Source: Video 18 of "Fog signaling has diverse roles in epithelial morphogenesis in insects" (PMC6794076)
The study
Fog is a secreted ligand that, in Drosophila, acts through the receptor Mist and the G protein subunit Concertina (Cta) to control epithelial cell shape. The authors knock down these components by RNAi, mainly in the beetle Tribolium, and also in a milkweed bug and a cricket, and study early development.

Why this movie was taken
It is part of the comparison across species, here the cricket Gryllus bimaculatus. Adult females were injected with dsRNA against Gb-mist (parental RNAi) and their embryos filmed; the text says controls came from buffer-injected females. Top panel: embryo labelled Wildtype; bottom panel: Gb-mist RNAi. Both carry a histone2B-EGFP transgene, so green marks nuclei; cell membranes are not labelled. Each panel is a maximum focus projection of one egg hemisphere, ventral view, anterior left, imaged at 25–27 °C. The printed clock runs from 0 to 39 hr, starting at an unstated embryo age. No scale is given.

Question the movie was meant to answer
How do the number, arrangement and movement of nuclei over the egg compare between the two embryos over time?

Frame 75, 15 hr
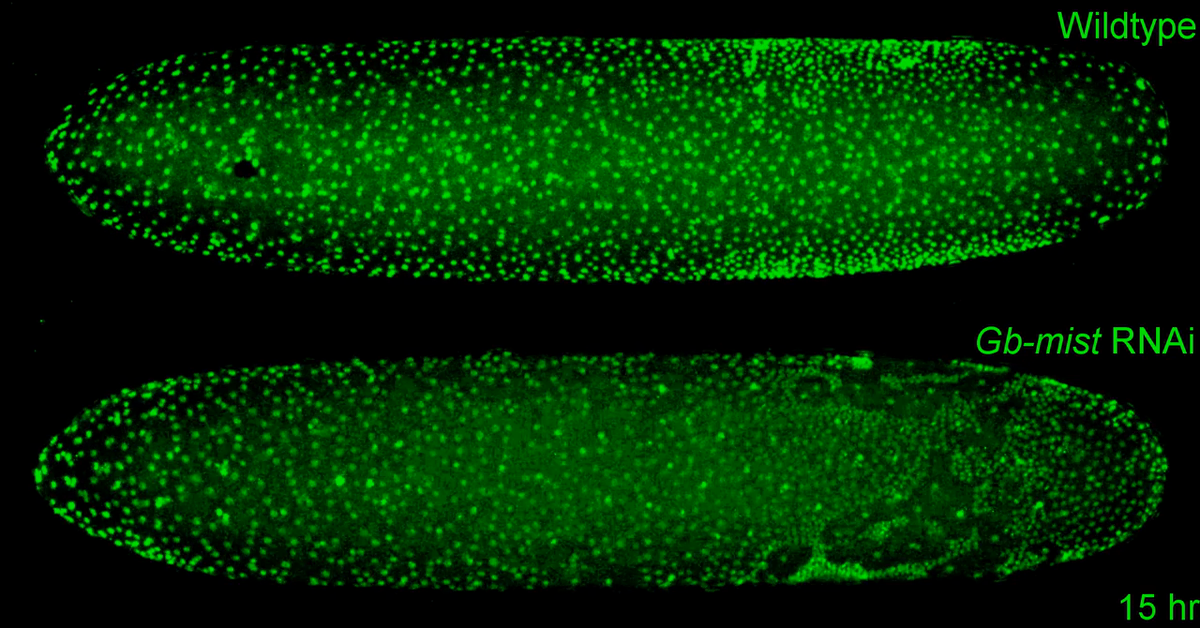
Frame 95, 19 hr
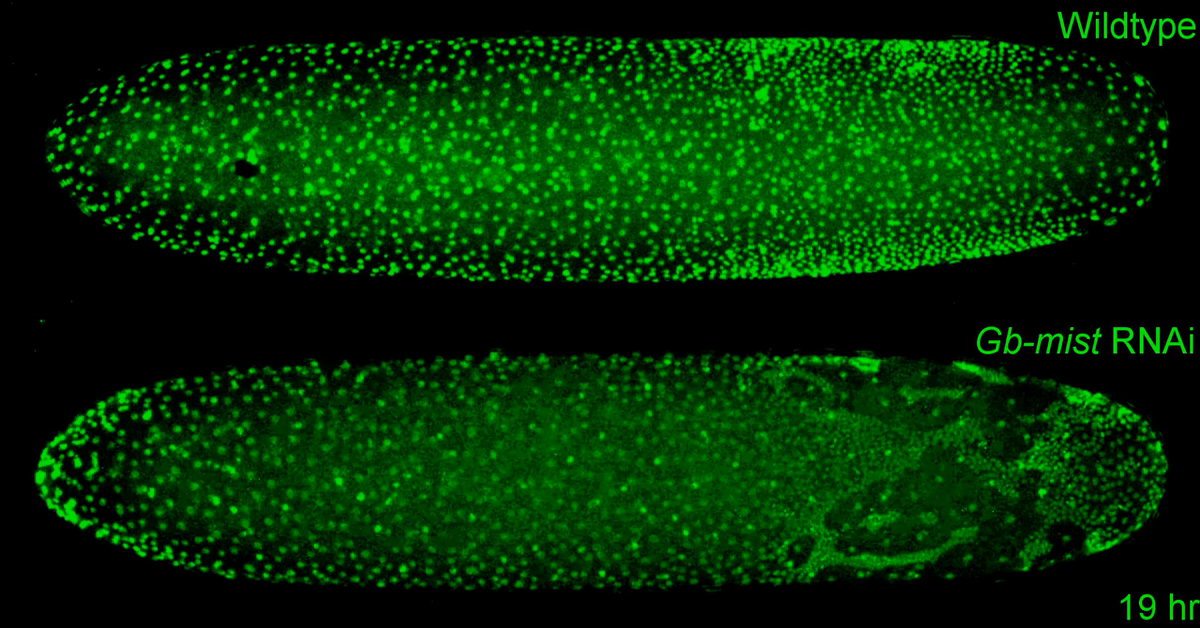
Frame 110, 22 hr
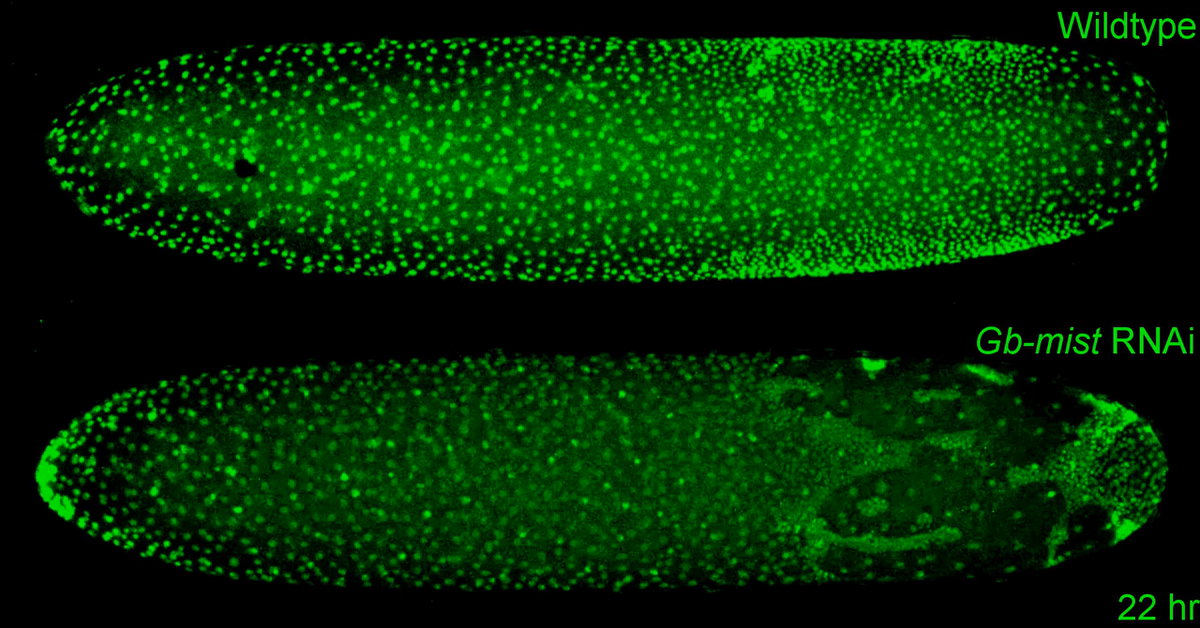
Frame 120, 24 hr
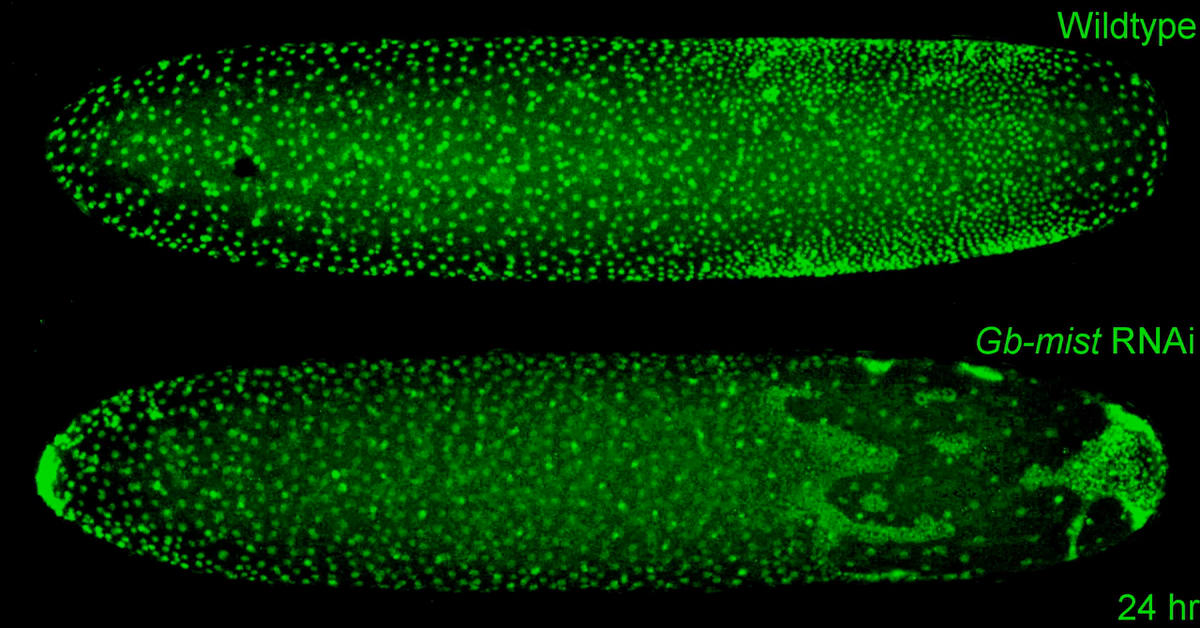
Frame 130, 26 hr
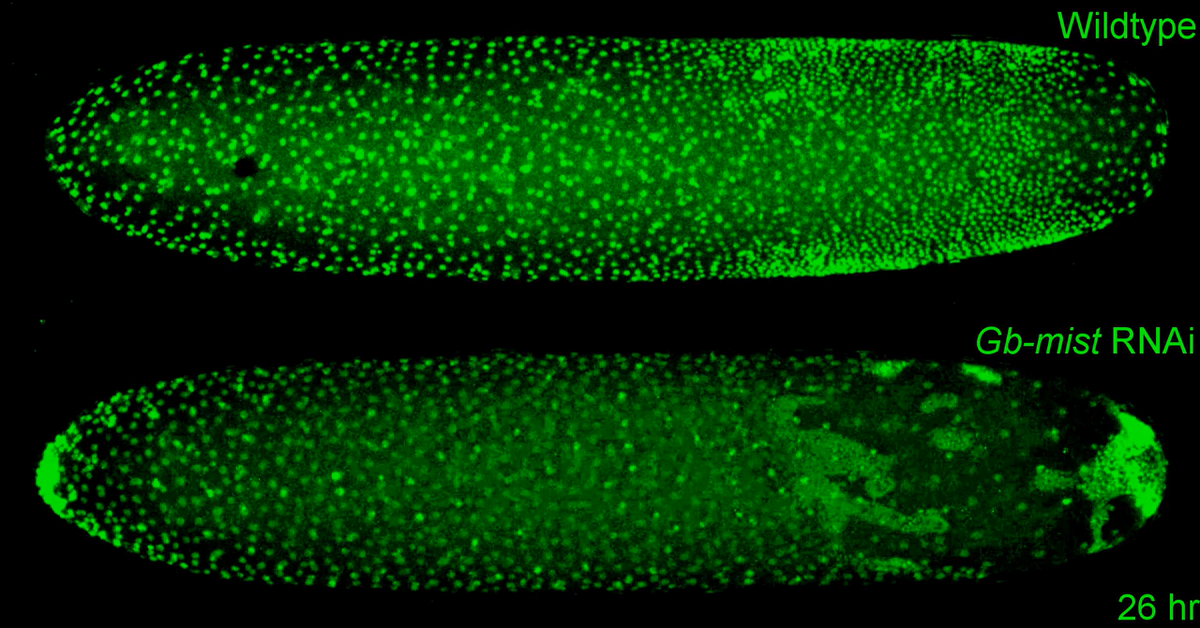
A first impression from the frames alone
Large, well-spaced nuclei stay put across the gaps while packed tissue retracts past them. Seen: as small packed nuclei withdraw into fragments, larger separate nuclei remain across the cleared area, hardly move (under 1% of egg length at 20-22 hr by my notes) and do not join the fragments. Inference: the gaps may not be bare yolk. Flat extraembryonic-like cells may already lie there, so the sheet may unmix into two cell types instead of simply tearing. Yolk nuclei uncovered by retraction are the main alternative. The two readings imply different roles for Mist: sheet integrity versus orderly sorting of embryonic and extraembryonic tissue.

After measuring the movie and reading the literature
Holes in cricket blastoderm uncover probable yolk nuclei
When the cricket embryo's cell layer pulls apart after mist knockdown, sparse large nuclei are seen in the gaps, but similar sparse nuclei also show through intact tissue in the one normal embryo filmed, so they are most likely ordinary yolk nuclei, although their depth was not tested.

What decides this question, depth and cell borders in the gaps, was not recorded. The movie is one projection per embryo with nuclei only, so the identity of the gap nuclei is inferred.

In the Gb-mist RNAi embryo the sheet of nuclei opens and its posterior half contracts into fragments. The first reader saw large, spaced nuclei left in the openings and proposed that the sheet unmixes into two cell types rather than tearing.

The observation holds. Over 40 distinct hourly images, gaps carry 1.0-1.3 nuclei per 1000 px2, against 3.4-4.0 in the anterior extraembryonic field. They step a median 3.2 px per hour, 0.28% of egg length, in 130 of 155 nucleus-hours, but drift up to 4.1% over 8-12 h. Tissue passing over a nucleus was seen in few: of 12 tracked gap nuclei, 4 were earlier amid packed nuclei, only 1 of them cleanly; 3 were in sparse surroundings already at 12 h and 5 could not be traced back. The clean one follows a bright clump and may be debris.

The unmixing reading is not supported. In the one wildtype embryo, 21 similar sparse, bright nuclei lie among dense germ nuclei at 39 h; 19 of 21 chain back to 36 h and 15 of 21 to 34 h. Nuclei that appear without holes need no sorting of the sheet to explain them. Density at the middle threshold is similar, 0.90-0.94 in gaps, 0.46-0.72 in packed RNAi tissue and 0.47-0.72 in wildtype. They also show inside intact RNAi fragments. A closer-spaced sheet spreads from the lower flank into the gaps by 34-39 h (by eye), as if serosa arrives later.

Against this: at the strict threshold wildtype density is lower than in gaps (0.06-0.32 against 0.47-0.90), at the loose one higher; wildtype counts rise late; fixed-box counts did not resolve the arriving sheet; near some nuclei tissue moved with them; and gap nuclear width overlaps that of extraembryonic nuclei. Flat cells lining the gaps therefore remain possible, about 10%.

The likeliest account, about 80%, is yolk nuclei uncovered by retraction. The paper reports holes in 19 of 19 Gb-mist and 19 of 19 Gb-cta embryos, and Fig 10J-L shows nuclei in the holes in 3 of 3 stills without comment. Yolk nuclei in this line are marked in PMC8051952, opened in passages. The finding is real in this embryo, probably ordinary, and says nothing yet about what Mist does. Optical sections through a gap with a membrane marker would settle it.

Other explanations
(a) Flat extraembryonic-like cells already line the gaps, so two cell types unmix: about 10%. For: nuclear width overlaps that of extraembryonic nuclei; at least one hole is rounded with a single central nucleus; 8 of 12 gap nuclei were never shown under packed tissue. Against: similar nuclei in intact wildtype germ tissue (19 of 21 persist 36-39 h), low density, and a separate sheet apparently moving in later. Not excluded without a membrane marker.
(b) Surface nuclei left behind without dividing: about 7%. For: at 0 h all nuclei are sparse and bright, and three tracks (0, 7, 16) are already in sparse surroundings at 12 h. Against: wildtype has similar nuclei with no holes; identity before about 12 h is insecure at hourly sampling.
(c) Clumped or dying cells: about 3% as a general cause. The brightest body, track 5, follows a bright clump at 9-15 h. It is also the cleanest example of tissue passing a nucleus, so that example itself may be debris.
(d) Drift or compression artefact: unlikely.

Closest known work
PMC8051952 (opened, passages read): Gryllus Toll/BMP study with the same histone2B-eGFP line. Same: a legend says 'Arrowheads indicate yolk nuclei' in control and knockdown movie stills; it describes serosa as widely spaced large nuclei closing over the embryo at 35-40 h. Different: no mist knockdown; no holes in what I read; its figures were not seen. What is left as new is only that such nuclei become visible in the holes of a mist embryo.
PMC9259616 (opened, passages read): tracks wildtype Gryllus nuclei to the periplasm; mentions yolk nuclei as a subset left behind in Drosophila and says cricket nuclei remain in the periplasm once there.
PMC6231767 (abstract only): Megaselia serosa is coupled to the yolk sac before spreading.
PMC6794076 (source, opened): reports the holes, not the nuclei in them.

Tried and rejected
Nearest-neighbour isolation with a low threshold: swamped by noise. First census gave no output, redone in a check. Cap-edge positions: unreliable. Counts by height did not resolve the flank sheet. Of 20 seeds, 3 had no detection, 2 fell on one stationary object near (993,510) that looks like debris, 2 on tissue patches, 1 inside a fragment, leaving 12 gap nuclei. My first version said covered-then-open was general; a check supports it in 4 of 12, 1 cleanly, so it is narrowed.

